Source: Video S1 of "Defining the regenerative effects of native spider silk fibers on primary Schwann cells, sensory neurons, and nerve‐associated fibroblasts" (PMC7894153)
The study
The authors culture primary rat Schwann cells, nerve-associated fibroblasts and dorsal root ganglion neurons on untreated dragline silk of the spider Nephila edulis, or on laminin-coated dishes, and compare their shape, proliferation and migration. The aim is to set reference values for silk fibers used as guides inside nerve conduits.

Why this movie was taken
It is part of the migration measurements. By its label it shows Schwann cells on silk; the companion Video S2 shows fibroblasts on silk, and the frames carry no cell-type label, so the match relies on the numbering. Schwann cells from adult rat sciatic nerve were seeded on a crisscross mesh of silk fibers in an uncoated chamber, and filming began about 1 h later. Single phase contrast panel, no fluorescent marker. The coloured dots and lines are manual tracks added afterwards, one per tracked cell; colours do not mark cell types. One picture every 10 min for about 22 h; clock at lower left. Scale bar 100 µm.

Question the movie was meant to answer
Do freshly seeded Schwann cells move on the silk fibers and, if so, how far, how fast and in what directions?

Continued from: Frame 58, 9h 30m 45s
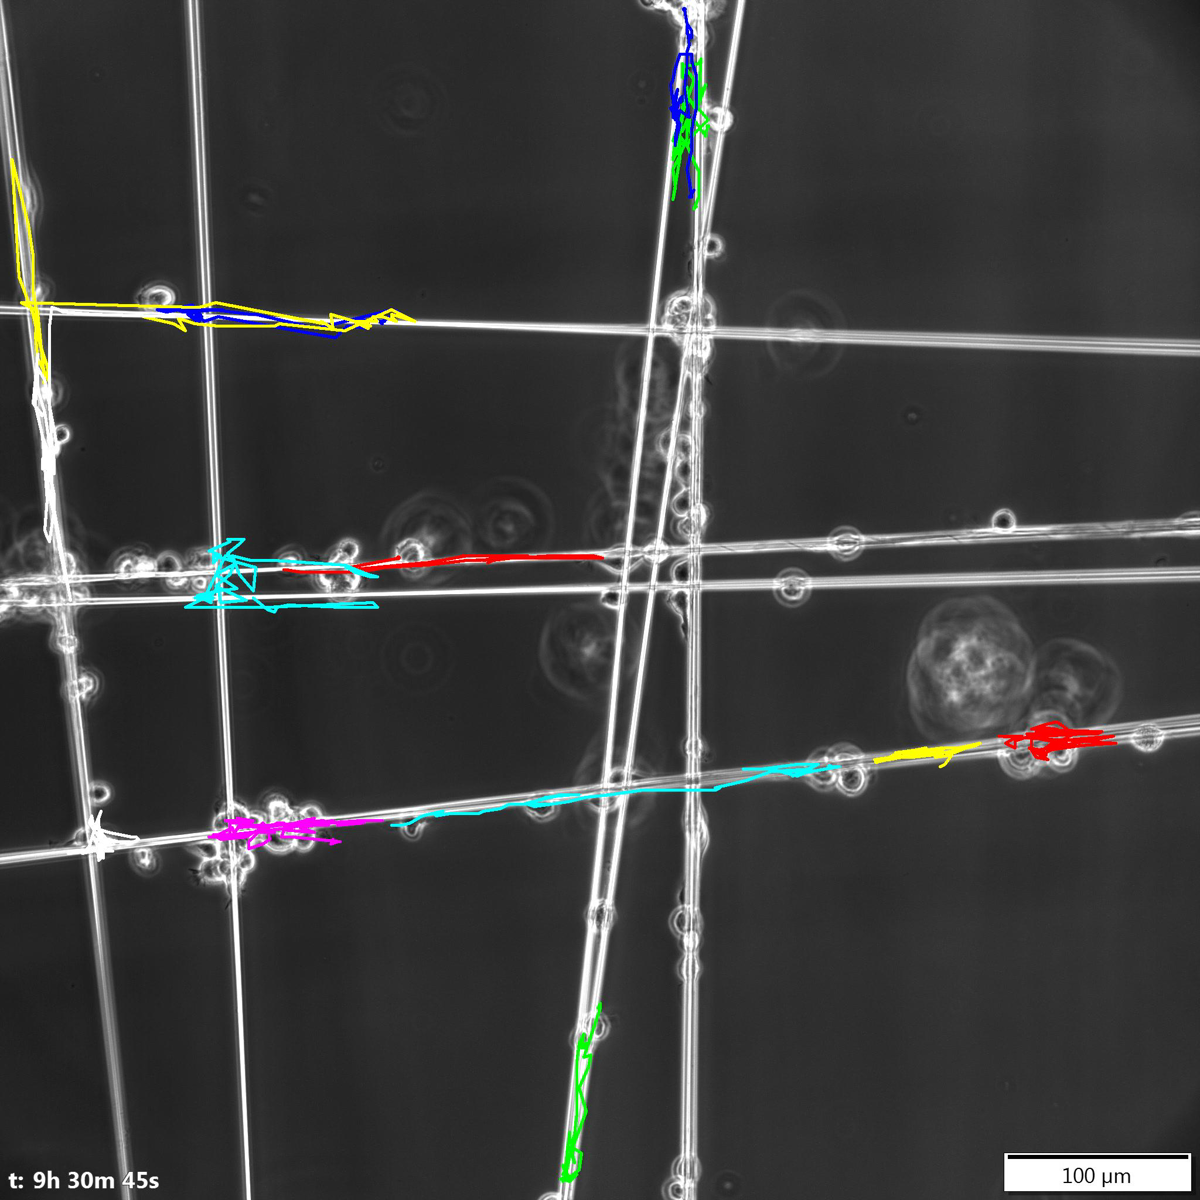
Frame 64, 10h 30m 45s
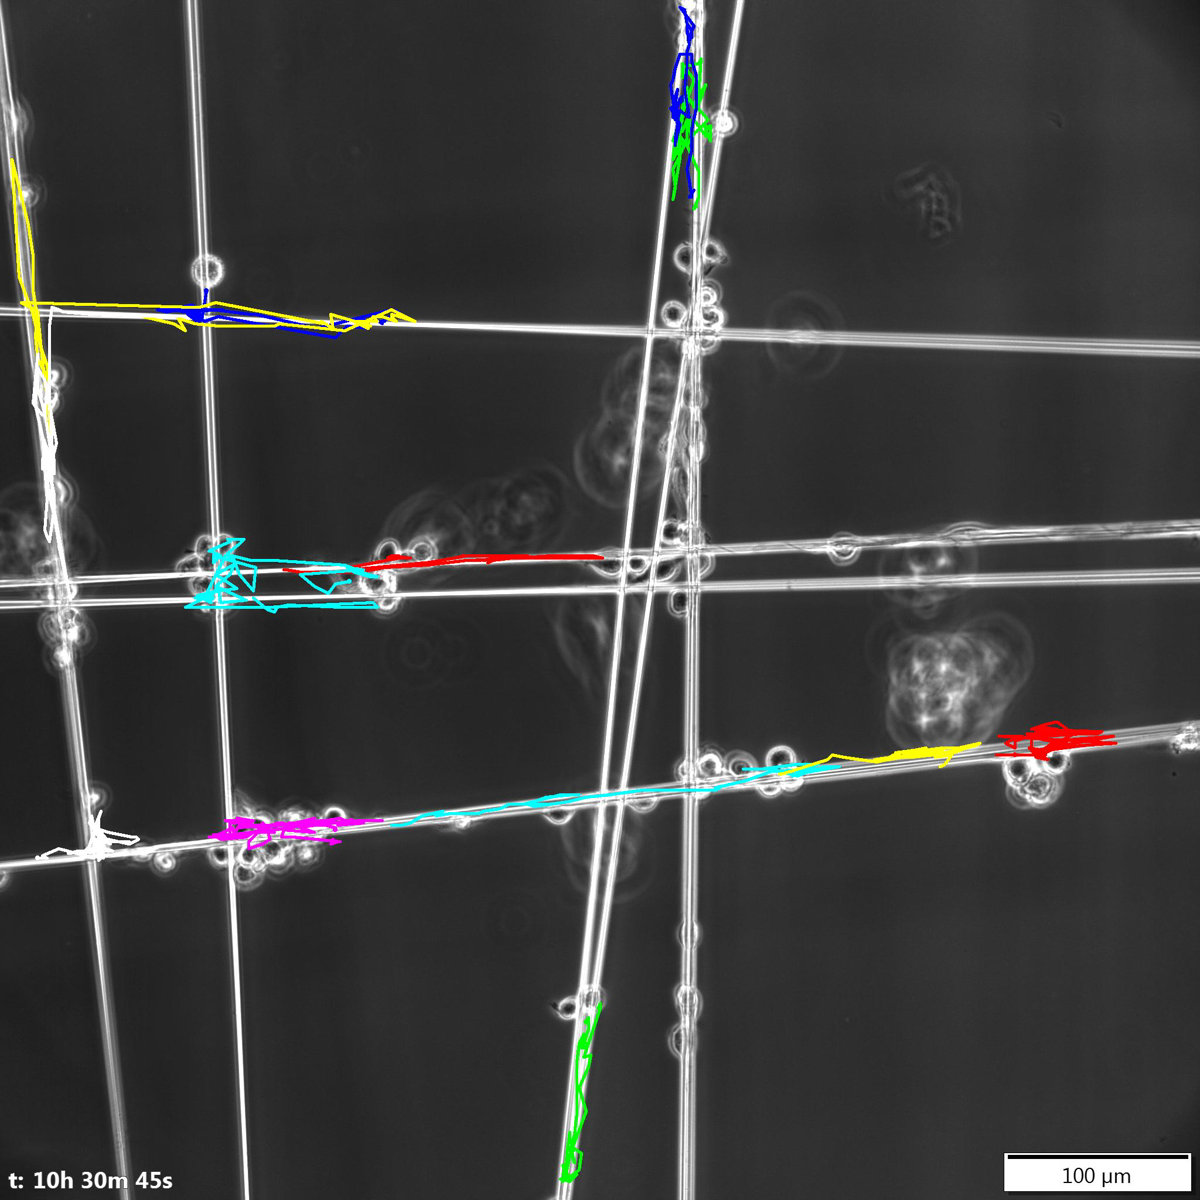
Schwann cells keep travelling while round, and fiber junctions act as meeting points and turns. On the lower vertical strand, a round pair climbs about 70 to 80 µm inward, mostly by 10h at about 2.5 µm/min, then slows. Without visible spreading, either small adhesions pull it or passive sliding contributes. At the upper left, a tracked cell reaches the crossing within 10 min, pauses, then turns some 20 µm up the vertical fiber.

Groups reassemble by cohesion and traction. The row left of the middle left crossing gathers there around 10h, and the lower left ball is drawn into the row along the lower strand. In contrast, the upper right cluster loosens into separate round cells. The lower-strand pair reverses inward toward the next crossing, and a tracked cell from the aggregate follows about 50 µm, so outward travel was not a fixed polarity.

A defocused ball beside the large aggregate shifts past it after 10h10, probably drifting with little or no grip on silk.

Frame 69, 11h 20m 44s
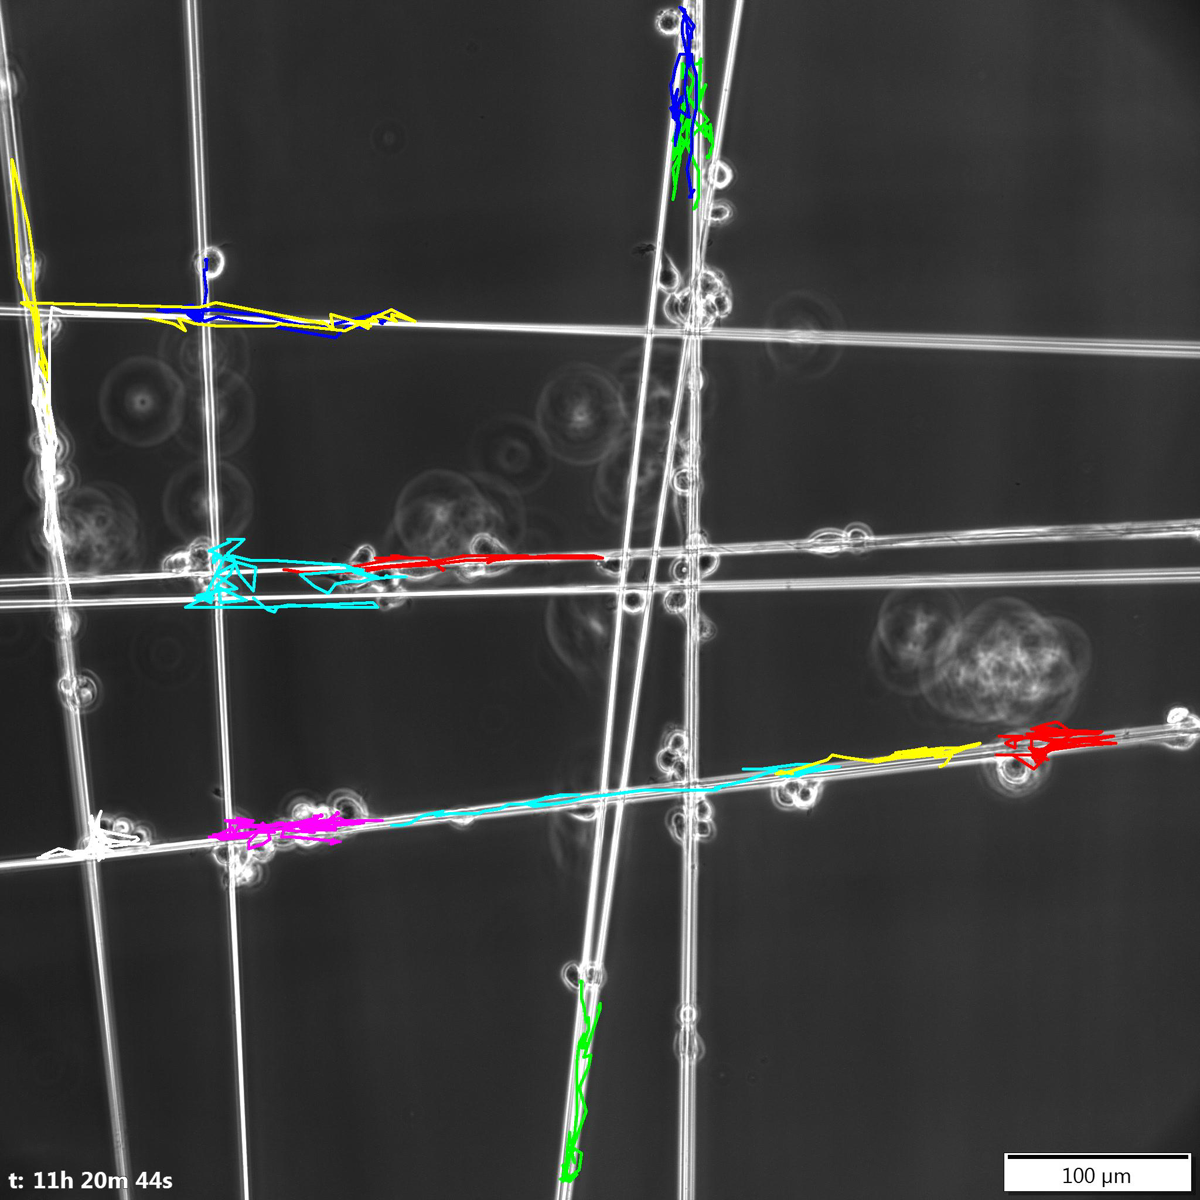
Schwann cells keep rebuilding contacts rather than spreading stably along the silk. At the upper right crossing, loosened round cells pull together into a compact cluster, one staying stretched toward the neighbouring strand while another slides about 28 µm down toward it. The small group hanging under the outer lower strand, below the defocused aggregate, also tightens into a ball. The row near the right vertical fiber splits by 10h50: one part rearranges above and below the crossing, the other balls up on the lower strand.

On the far middle strand, the inward domed cell flattens but hardly moves, while a round cell appears beyond it at 11h10 and closes some 25 µm in 10 min. It is probably its outward partner, whose flat profile has gone, so their separation was reversible.

The defocused aggregate shifts about 30 to 40 µm away from the lower strand, and more defocused round bodies appear at the upper left, probably cells lacking grip on the silk.

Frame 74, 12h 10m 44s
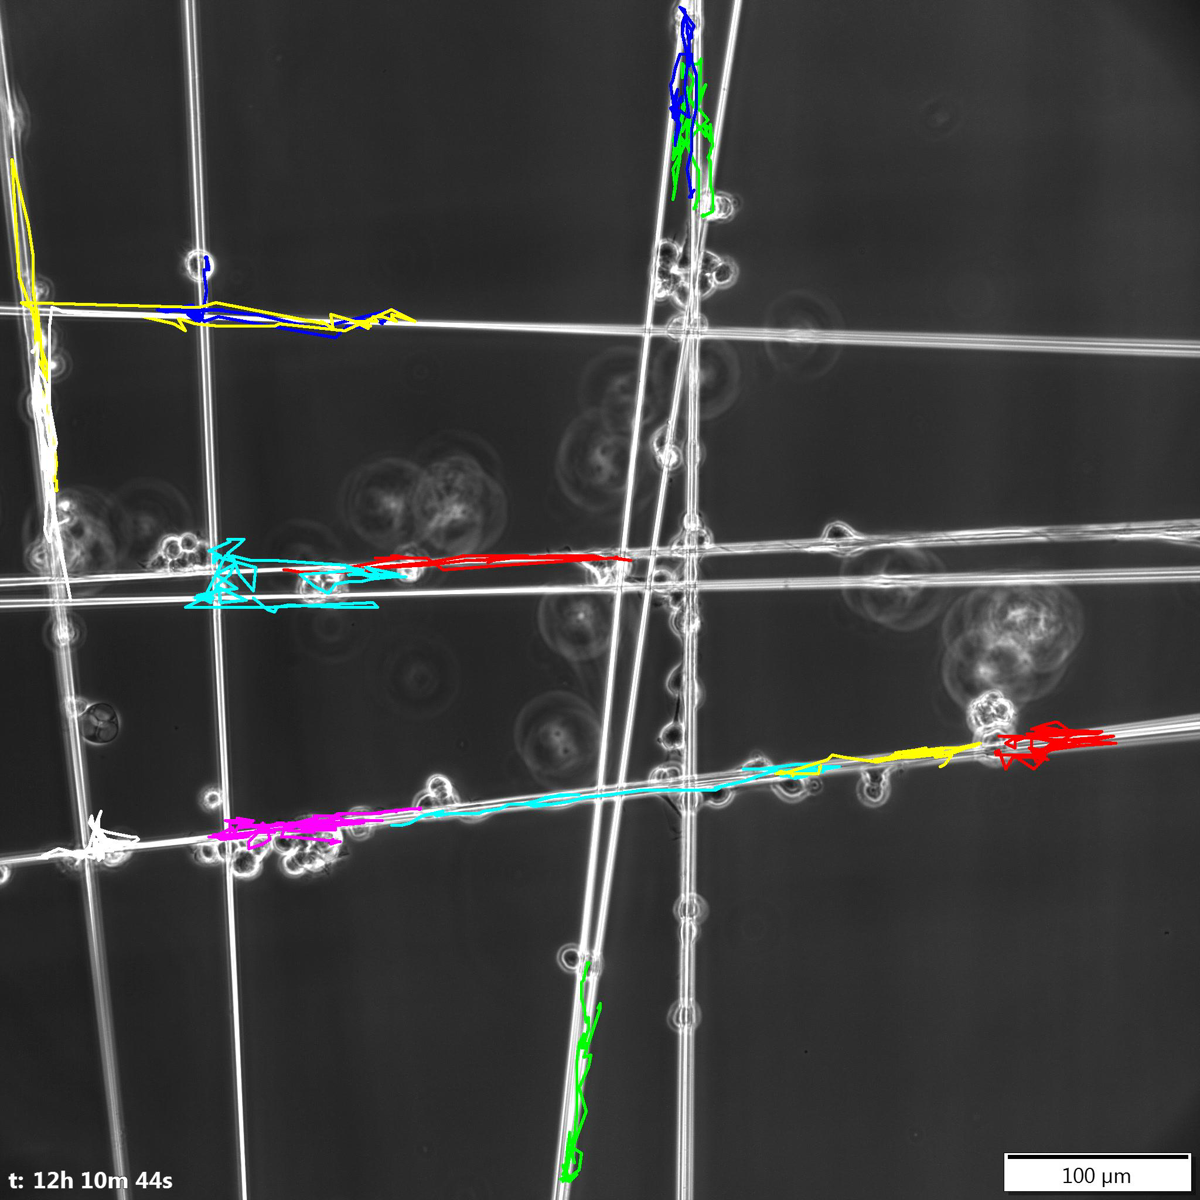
Schwann cells still swap partners and reverse along the silk halfway through the recording. On the middle strand, a round cell leaves the cluster that the lead track had joined and moves outward again: it covers about 45 µm by 11h40, then slows near the slanted strands, where the track now follows it. If this is the same cell, its polarity has reset since its inward run.

The lower left row splits. A small round group breaks off and travels outward while the rest hangs below the fiber, so cells with traction have probably torn free of their neighbours. The upper right cluster opens too, its cells settling on adjacent strands as a tracked cell slides about 20 µm toward them.

I had read the defocused aggregate as drifting without grip. It now lengthens toward the lower strand from 11h50, and by 12h10 focused cells link it to the silk. A few cells may have stayed anchored, though recapture is also possible.

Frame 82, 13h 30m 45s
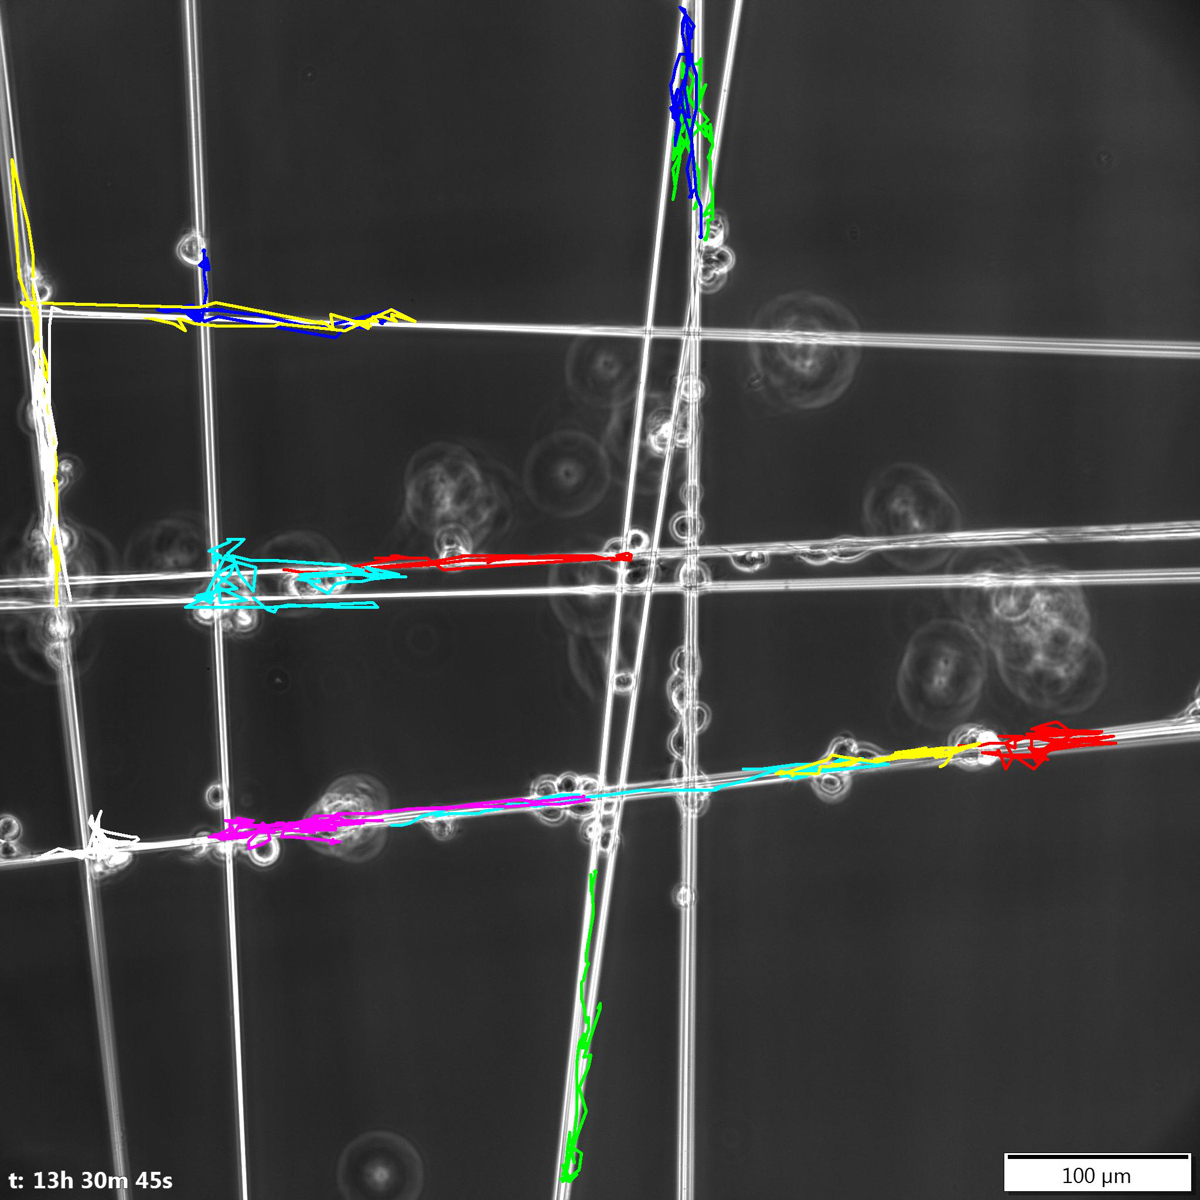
Schwann cells are converging on the crossing of the lower strand and slanted fibers, which again acts as a meeting point. The small group that broke from the lower left row keeps going: its tracked cell covers about 90 µm, fairly steadily at 1 to 1.5 µm/min after 12h20, then slows on arrival. The round tracked cell lower on the slanted strands climbs some 50 µm toward the same crossing. The middle-strand lead cell has meanwhile paused at its own junction with the slanted strands.

Groups keep dividing: the upper right cluster splits, one part compacting beside its tracked cells while others slide inward.

The large defocused aggregate now sits apart from the focused cells that remain on the lower strand, so the link I described was short-lived or only overlap. A defocused ball also crosses about 145 µm of fiber-free space by 13h20, probably drifting. At up to about 2 µm/min it matches silk-bound cells, so speed alone cannot prove crawling. It is gone from the open space at 13h30, when a defocused clump first lies over the lower left row; silk or its cells may have caught it.

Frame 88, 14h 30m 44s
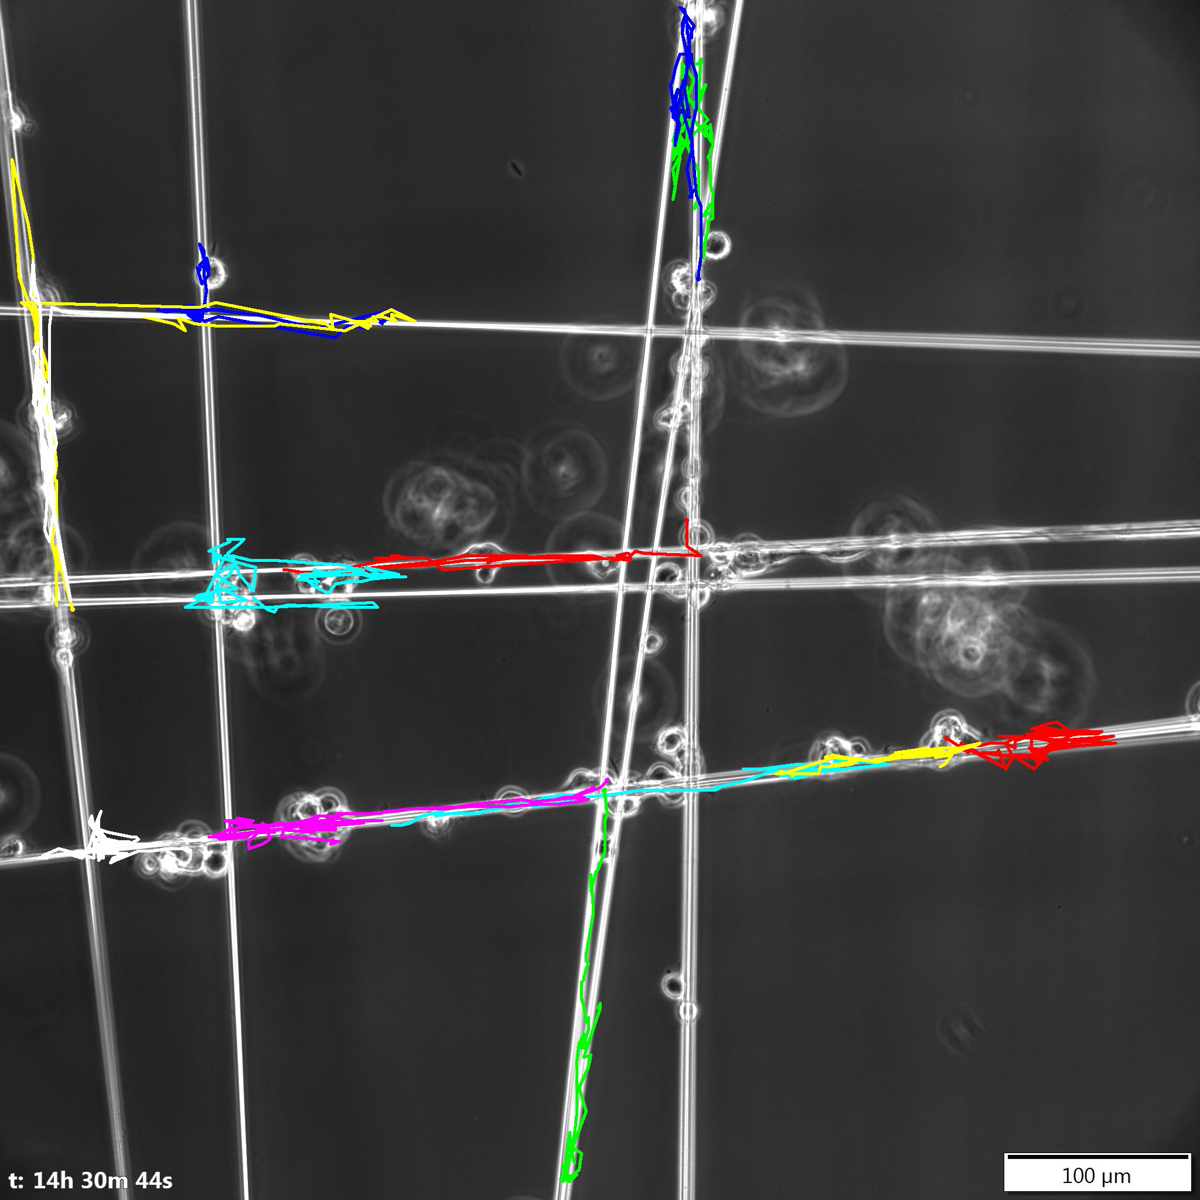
Schwann cells now turn a second junction into a gathering point, where the middle strands meet the right vertical fiber. Scattered round cells cluster there by about 14h, while the column on the vertical fiber below empties, some cells massing near the lower strand. The middle-strand lead cell ends its pause, makes about 30 µm in one 10 min step to join them, then turns some 20 µm up the vertical fiber. Crossings offer extra silk and neighbours, so they probably both hold cells and let them change course. By 14h30 the cluster stretches along the middle strand, as traction against cohesion would produce.

At the lower junction, the cell climbing the slanted strands gains nearly 50 µm and arrives beside the tracked cell that only jitters there, completing the convergence. At the upper right, one tracked cell slides about 20 µm inward while its partner stays, again dividing their cluster.

The defocused aggregate absorbs a neighbour and shifts some 40 µm without visible silk contact, probably drifting.

